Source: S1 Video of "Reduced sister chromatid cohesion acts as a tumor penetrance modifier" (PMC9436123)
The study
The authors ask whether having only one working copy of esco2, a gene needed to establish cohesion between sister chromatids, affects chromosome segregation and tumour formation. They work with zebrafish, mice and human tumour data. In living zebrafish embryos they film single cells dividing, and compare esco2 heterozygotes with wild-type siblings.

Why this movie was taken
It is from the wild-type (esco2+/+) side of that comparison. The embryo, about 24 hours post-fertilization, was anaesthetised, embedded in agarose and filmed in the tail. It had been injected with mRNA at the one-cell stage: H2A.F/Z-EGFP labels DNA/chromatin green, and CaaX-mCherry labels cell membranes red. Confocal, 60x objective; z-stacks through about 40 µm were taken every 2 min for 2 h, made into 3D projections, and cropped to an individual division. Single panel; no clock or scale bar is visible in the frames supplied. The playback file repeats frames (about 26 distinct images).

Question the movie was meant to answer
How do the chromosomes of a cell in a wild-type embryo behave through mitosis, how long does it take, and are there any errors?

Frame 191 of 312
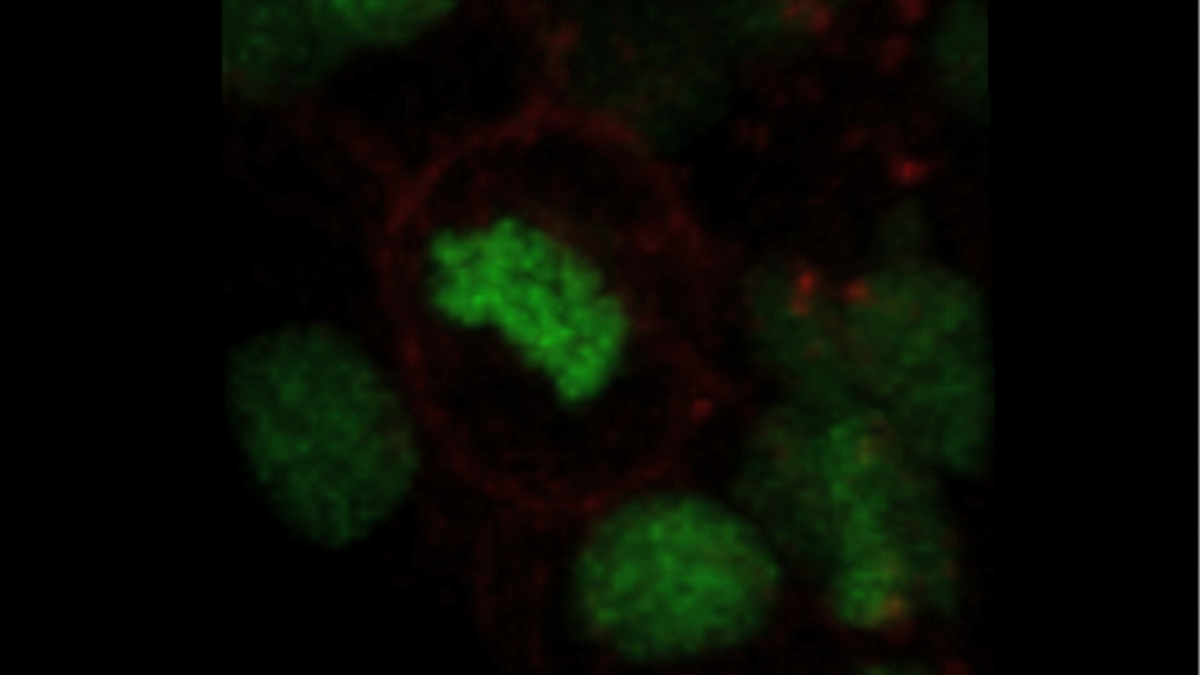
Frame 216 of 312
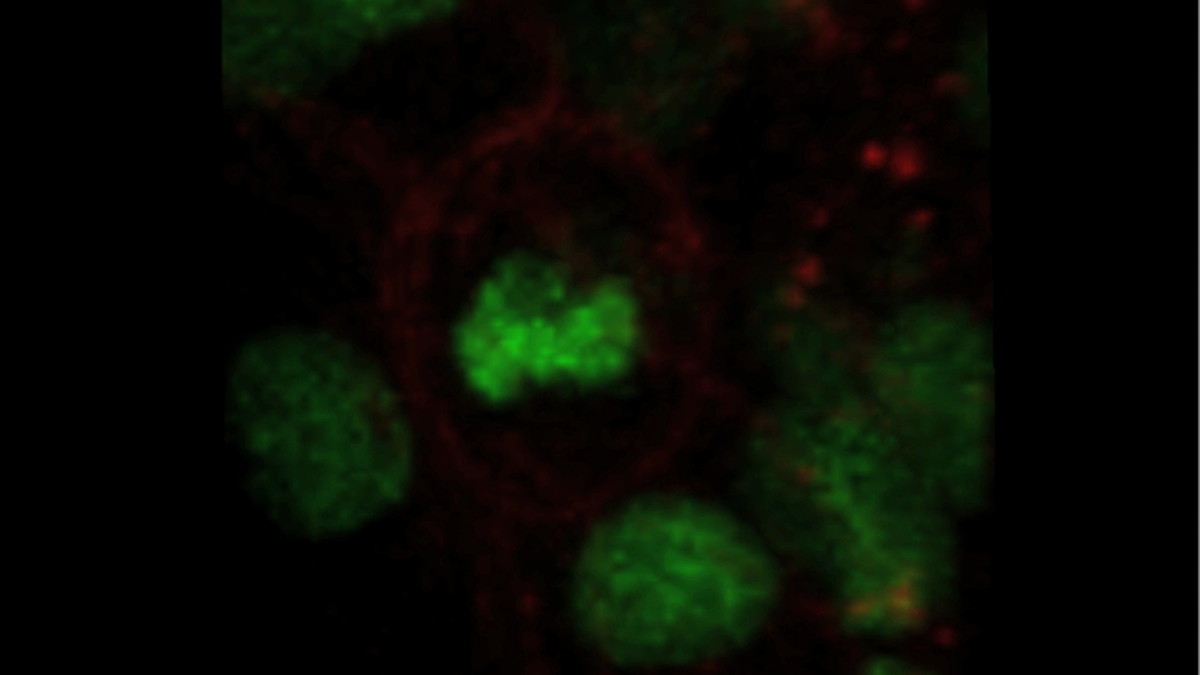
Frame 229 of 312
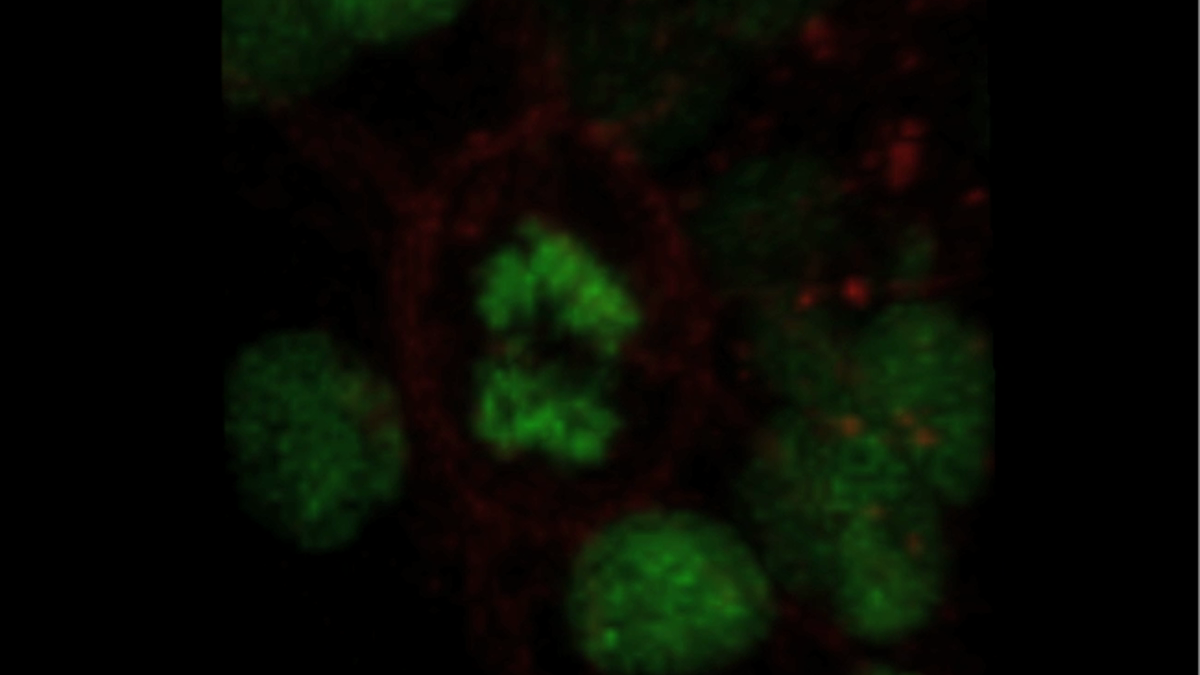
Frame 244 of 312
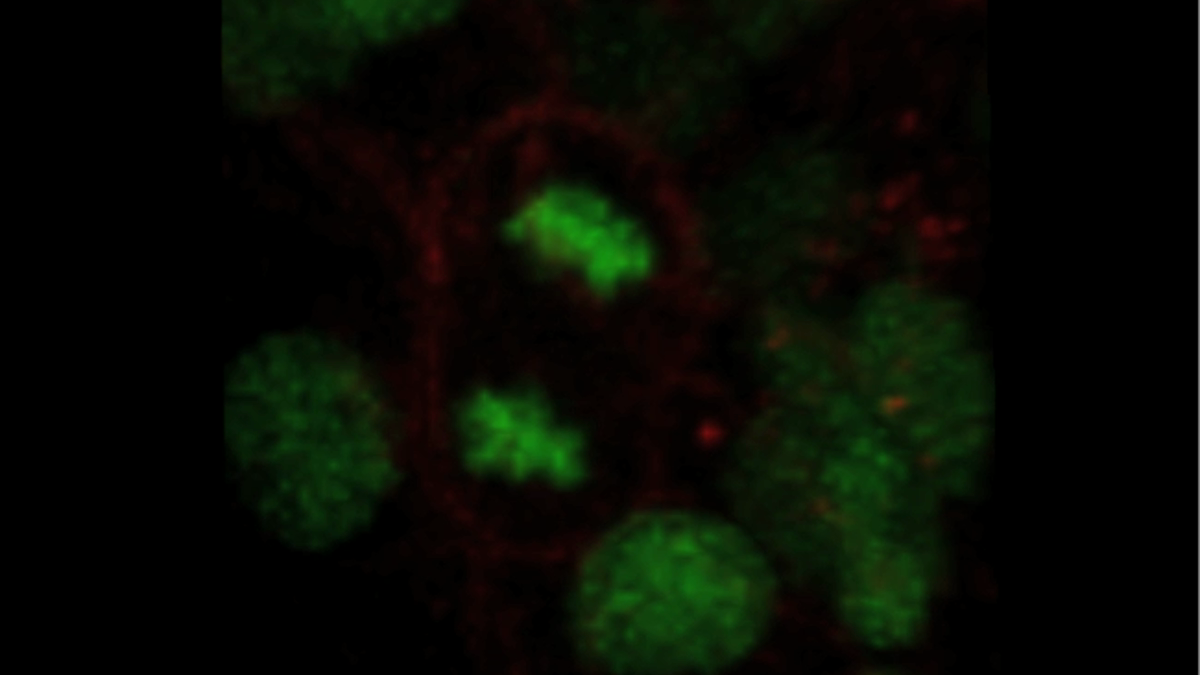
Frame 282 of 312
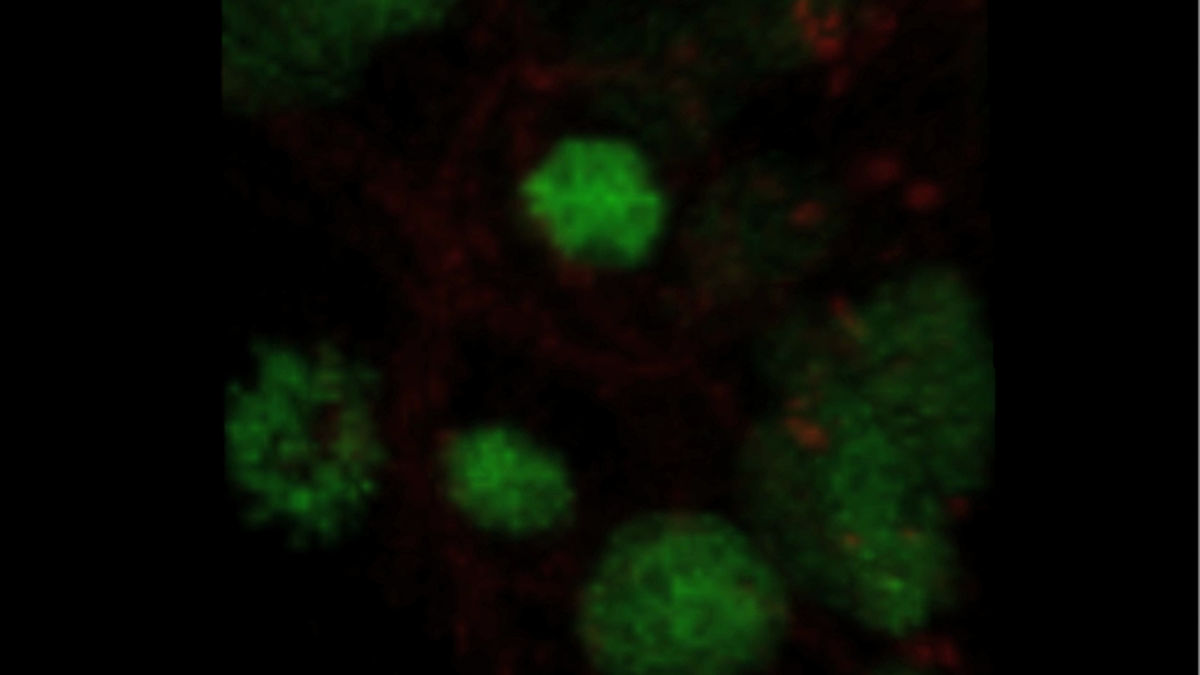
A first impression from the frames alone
The plate swings toward the cell's long axis just before anaphase, then the segregating sets swing partly back. Seen: at frames 167-191 the plate is a steep oblique bar. At 216 it lies roughly across the long axis of the visibly elongated cell, and anaphase is seen at the next time point (229). By 244-263 both chromosome bars, and the new membrane between the daughters, are oblique again, tilted in the same sense as the earlier plate but less steeply. So the pre-anaphase turn described in the notes was probably not a one-way rotation to a final angle. Inference: the spindle may rock about a preferred axis, or alignment with the long axis may come just as the last attachments are satisfied. Division along the long axis is common in animal cells, but a partial reversal during chromosome segregation is not explained by the notes. Tilt of a ring-like plate in projection could mimic part of the swing.

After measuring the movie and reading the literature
Dividing chromosomes rock before and during separation
In one zebrafish embryo cell that had trouble lining up its chromosomes, the chromosome plate turned by about 50 degrees in projection to lie across the cell's long axis just before separation and the separating sets then swung about 25-35 degrees back; a last turn followed by a smaller return was seen in 3 of 4 cells that could be measured, and it fits spindle rocking already known in other animals.

What is missing comes first. There is no spindle marker, no z-stack and no movie of an error-free wild-type division. S1 is the paper's one wild-type mitosis of 73 with an error. The cause of the swing is therefore inferred.

The swing itself is in the pixels, in one cell. The plate lies at 130-134 degrees at frames 172-185, is broad and uncertain at 210, and lies at 188-191 at 222, the last image before anaphase. The sets then lie at 162-166 and later 145-157 degrees. The cell outline stays at 93-102 degrees through frame 235 and the left neighbour nucleus at 115-123 through 250. The plate normal is thus about 55 degrees off the cell axis, then within 8, then about 30 off again.

It is not a special last step. The same plate had turned 55-60 degrees the other way between 144 and 172. In S2 the plate goes from 66 to 44 degrees before anaphase and the sets return to 56-60. In S6 the lower cell goes from 70 to 34, with sets at 41-55. The upper S6 cell turns without a clear return, which counts against a rule. A turn with partial return is thus seen in 3 of 4 measurable cells, and the returns outside S1 are only about 10-20 degrees. S3 also turns widely, but its last plate nearly faces the viewer and cannot be measured.

Projection is the main worry. S3 proves that large tilts occur. In S1 the widths imply about 15-26 degrees of tilt if the plate is a rigid disc (inference), too little to make the swing; but late-aligning chromosomes or the first moments of anaphase could distort the 210-222 array. I put a real turn with partial return in S1 at about 70%.

That anaphase waits for long-axis alignment rests on one cell and was not tested; S5's array also changes orientation for two hours without dividing, but its cell axis was not measured.

The passages read do not report the turning. Fig 4A shows an unremarked change of tilt in a normal wild-type cell, by eye; Fig 5 concerns interphase micronuclei. Frog epithelial spindles are known to rotate to the long axis and oscillate before anaphase, and mouse epidermal divisions can reorient after onset. What is left is a small partial return at separation in a few zebrafish cells: a new case of a known kind, of low interest.

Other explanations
1. Reshaping of an incompletely aligned plate: S1 is the paper's single wild-type congression defect and late chromosomes may bias the 222 angle. Not excluded; about 15%.
2. Out-of-plane tilt of a ring in projection: seen at 198-222 and strongly in S3 at 218. A rigid-disc estimate says too small in S1; about 10% as sole cause.
3. The broadened last pre-anaphase array (S1 210-222, S2 71, S3 218) is already early anaphase, so its principal axis is not a plate angle. Not excluded; in S1 at 222 the array is still elongated (W/L about 0.5). About 4%.
4. Motion during stack acquisition: untested; about 1%.
5. Field drift or rotation: rejected by neighbours and outline.
6. Active late correction of the division axis: in S1 the sets move away from the measured cell axis, so correction to the long axis is not supported; an unseen tissue cue is untested.

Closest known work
Nearest opened: PMC5839792 (opened at passages), Sandquist et al. 2018, summarising Larson and Bement 2017 (not opened): in 100 Xenopus epithelial cells, metaphase spindles rotate to the long axis, then oscillate, and anaphase correlates with on-target cortical contacts. Same: turn to the long axis, rocking, anaphase. Differs: frog, labelled spindles, many cells, movements before anaphase.
PMC6959978 (opened at passages): mouse epidermal cells reorient after anaphase onset over about 1 h; same: axis not fixed at onset; differs: it is a correction toward a tissue axis. It cites Geldmacher-Voss 2003 for 90-degree spindle rotation in zebrafish neuroepithelium (not opened).
PMC11165716 (opened at passages): Drosophila spindles variable early, settling along the future division axis by about anaphase.
PMC11194556 (abstract only): ring-driven whole-cell rotation in C. elegans.
PMC3814721 (keyword search only): no match for rotation.
Left as new: only the small partial return within one or two images of onset in zebrafish tail cells (3 of 4 cells); not found described in the papers opened.

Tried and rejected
First segmentation window cut the cell, redone in a check. First S5 crop missed the cell, redone in a check. First S3 crop was clipped, redone in a check: turning is clear, but the plate just before anaphase is too round to measure. Cell outlines were not traced in S2, S3, S5 or S6, so alignment with the long axis was not tested there. Field rotation, repeated frames and threshold choice do not explain S1. An earlier draft said S2 had a different order; rechecked, S2 also shows a turn (66 to 44) before anaphase and a partial return (to 56-60) after it.

